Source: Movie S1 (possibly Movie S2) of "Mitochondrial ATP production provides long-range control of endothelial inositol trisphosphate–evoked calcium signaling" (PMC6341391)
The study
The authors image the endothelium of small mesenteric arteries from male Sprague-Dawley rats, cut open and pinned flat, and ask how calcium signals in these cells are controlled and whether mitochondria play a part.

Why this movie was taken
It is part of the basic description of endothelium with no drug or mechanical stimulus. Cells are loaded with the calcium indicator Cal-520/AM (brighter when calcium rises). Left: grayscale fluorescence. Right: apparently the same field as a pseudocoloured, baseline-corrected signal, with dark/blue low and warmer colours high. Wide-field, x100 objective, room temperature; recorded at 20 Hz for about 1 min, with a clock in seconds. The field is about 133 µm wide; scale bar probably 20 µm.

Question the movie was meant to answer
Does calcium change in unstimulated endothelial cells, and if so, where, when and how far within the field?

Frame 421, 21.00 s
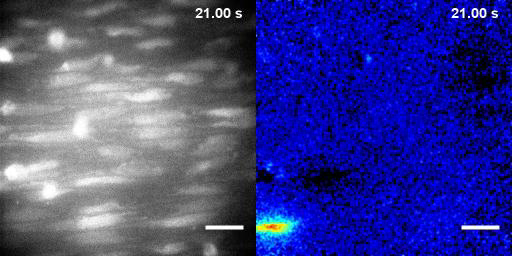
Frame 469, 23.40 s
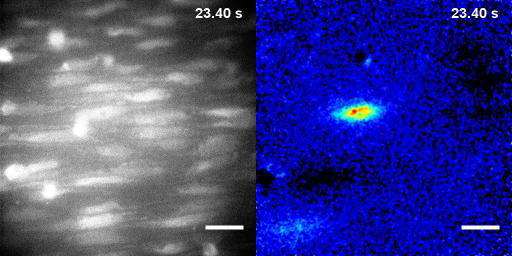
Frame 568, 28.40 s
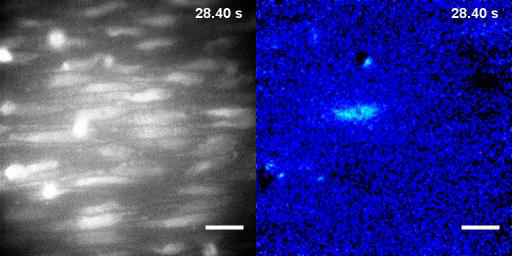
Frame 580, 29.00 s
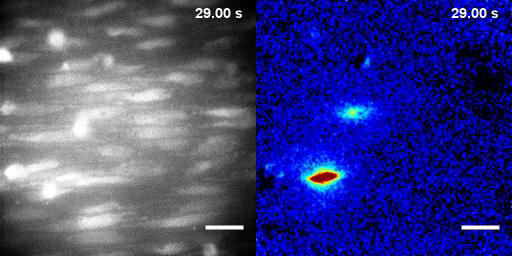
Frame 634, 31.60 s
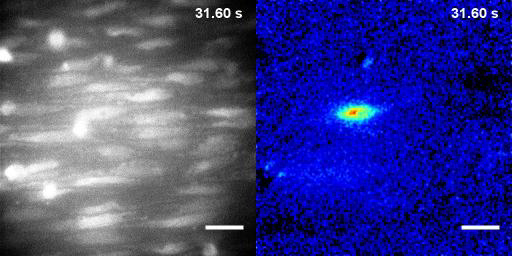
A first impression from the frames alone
The same outer-inner-outer release sequence is replayed about 31 s later. Frames and notes: the outer focus fires near 20 s, an inner focus about 9.5 µm away from 21.4 s, and the outer again near 26 s. The order repeats near 51, 53 and 56 s. The peak jumps between places instead of sliding. The repeated order and the similar delay to outer refiring (about 5-6 s, then about 5 s) suggest a fixed functional circuit inside one cell: the outer site leads, the inner follows and recovers more slowly. Relay by diffusing calcium or IP3 is inference. Two neighbouring cells end to end would also fit, because borders are unmarked.

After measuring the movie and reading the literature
One calcium flash hands on to its neighbour
In resting artery lining, a calcium flash at one spot was followed one to two seconds later by a flash about 9 µm away, and then the first spot flashed again; this ran twice in a minute at a single place, and the source paper describes events at the bottom left of this field as appearing to spread into a neighbouring cell.

The tests that would settle cause are missing: there is no border or ER stain, no coupling block and no separate stimulation of the two sites, and the pattern occurs twice at one site. The other two movies cannot test it.

What is seen is real. In the raw grey panel a focus near the left edge rises at 19.9 s, a second focus about 9 µm further in rises at 21.1 s, and the first rises again at 25.5 s. The order comes back at 50.9, 52.8 and 55.7 s. Peaks are 33-51 grey levels over noise of 1-2, without saturation. The inner site follows 2 of 4 outer events, the first of each pair. At the 2 refires it gains no more than bleed-through, although the refire at 55.7 s is as large as the event at 50.9 s (48 against 46).

Whether this is one cell or two is inference. The two footprints are opposed wedges lying side by side. In the same columns, the balance between the outer and inner signals changes 2.4- and 2.7-fold across rows a few µm apart, against 1.2- to 1.5-fold in one single-focus cell (3 events). A second control cell reached 1.8-fold, so this test is not clean. The bright centroid travels 11-18 µm, against 1-4 µm in 3 other cells. Against two cells, the sideways shift takes about 1 s, the inner event slides on after starting, blur mixes the signals, and the low correlation between outer and inner maps would also arise from a wave within one cell. I put two neighbouring cells at about 70% and one cell at about 25%.

The source paper supports the two-cell reading. The Figure 1 legend, for this field, says that on rare occasions events appear to spread to neighbouring cells and points to the bottom left. Its lowest trace shows the outer doublets. Figures 3, 4, 7 and 10 show other fields and no neighbour order.

What is left is small: same direction in 2 of 2, lags of 1.2 and 1.9 s, and no answer to 2 of 2 refires. Random placement of the inner events gives p of 0.02-0.03, with a window chosen after seeing the data. A recovering neighbour would fit, but so might a weaker trigger. The 5 s refiring may be the outer site's own rhythm. Evoked cell-to-cell spread in this tissue is known, and recent work argues against diffusion through gap junctions. The 'fixed circuit' is not shown.

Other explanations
1. One cell with two release sites joined by regenerative release (the first reader's circuit): about 25%. For: foci only 9 µm apart, overlapping signals, graded shift, inner wave slides on, and the paper says partial waves within cells are the commonest event. Against: opposed tapers, 2.4- to 2.7-fold row difference, and the authors' own wording.
2. Two independent sites matched by chance: about 5%. If the 2 inner events are placed at random, both fall within 2 s after one of the 4 outer events with p = 0.018 (independent) or 0.030 (circular shift). Window chosen after seeing the pattern.
3. Artefact: under 1%. Raw panel shows it, no saturation, no identical pair among successive decoded frames (every second frame of the file), and the two runs differ in lag and amplitude.
A 'fixed functional circuit' is not shown by 2 repeats. Whether the outer refire is triggered by the inner event or is the outer site's own rhythm cannot be told. Relay by calcium or IP3 is untested.

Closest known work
- Nearest: PMC6341391 (opened), the source paper. Same field; names the spread to a neighbour and plots the doublets. Left over: direction 2 of 2, lags 1.2 and 1.9 s, and no inner event after 2 of 2 refires.
- PMC12243451 (opened, passages): in intact resistance arteries an IP3 rise in one endothelial cell triggers regenerative signals in neighbours, reported not to depend on gap junction diffusion of Ca2+ or IP3. Same kind of spread, but evoked. If two cells are involved, it argues against relay by diffusion.
- PMC9328419 (opened, passages): ACh-evoked propagating waves in mesenteric endothelium; evoked.
- PMC10750190 (opened, passages): unstimulated NRK epithelial cells, spontaneous calcium spread through successive contiguous groups; different tissue.
- PMC6180170 (opened, passages): sequential spiking in hepatocytes; different tissue.

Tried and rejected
- Saturation and display scaling: rejected on the raw panel.
- Single-focus sliding wave: disfavoured, since the inner rise has its own focus. Pure jump: also rejected, since the inner event slides on.
- Bleed-through as the reason for the small inner signal at the refires: measured; the inner gain is no larger than bleed-through.
- Row-ratio control: lower in one cell (3 events), but up to 1.8-fold at the upper right.
- Three-component NMF: third component diffuse; not used to draw borders.
- Other movies: no usable field.
- Literature search for a fixed cell order in unstimulated endothelium: no direct match in titles and abstracts, which does not show absence.

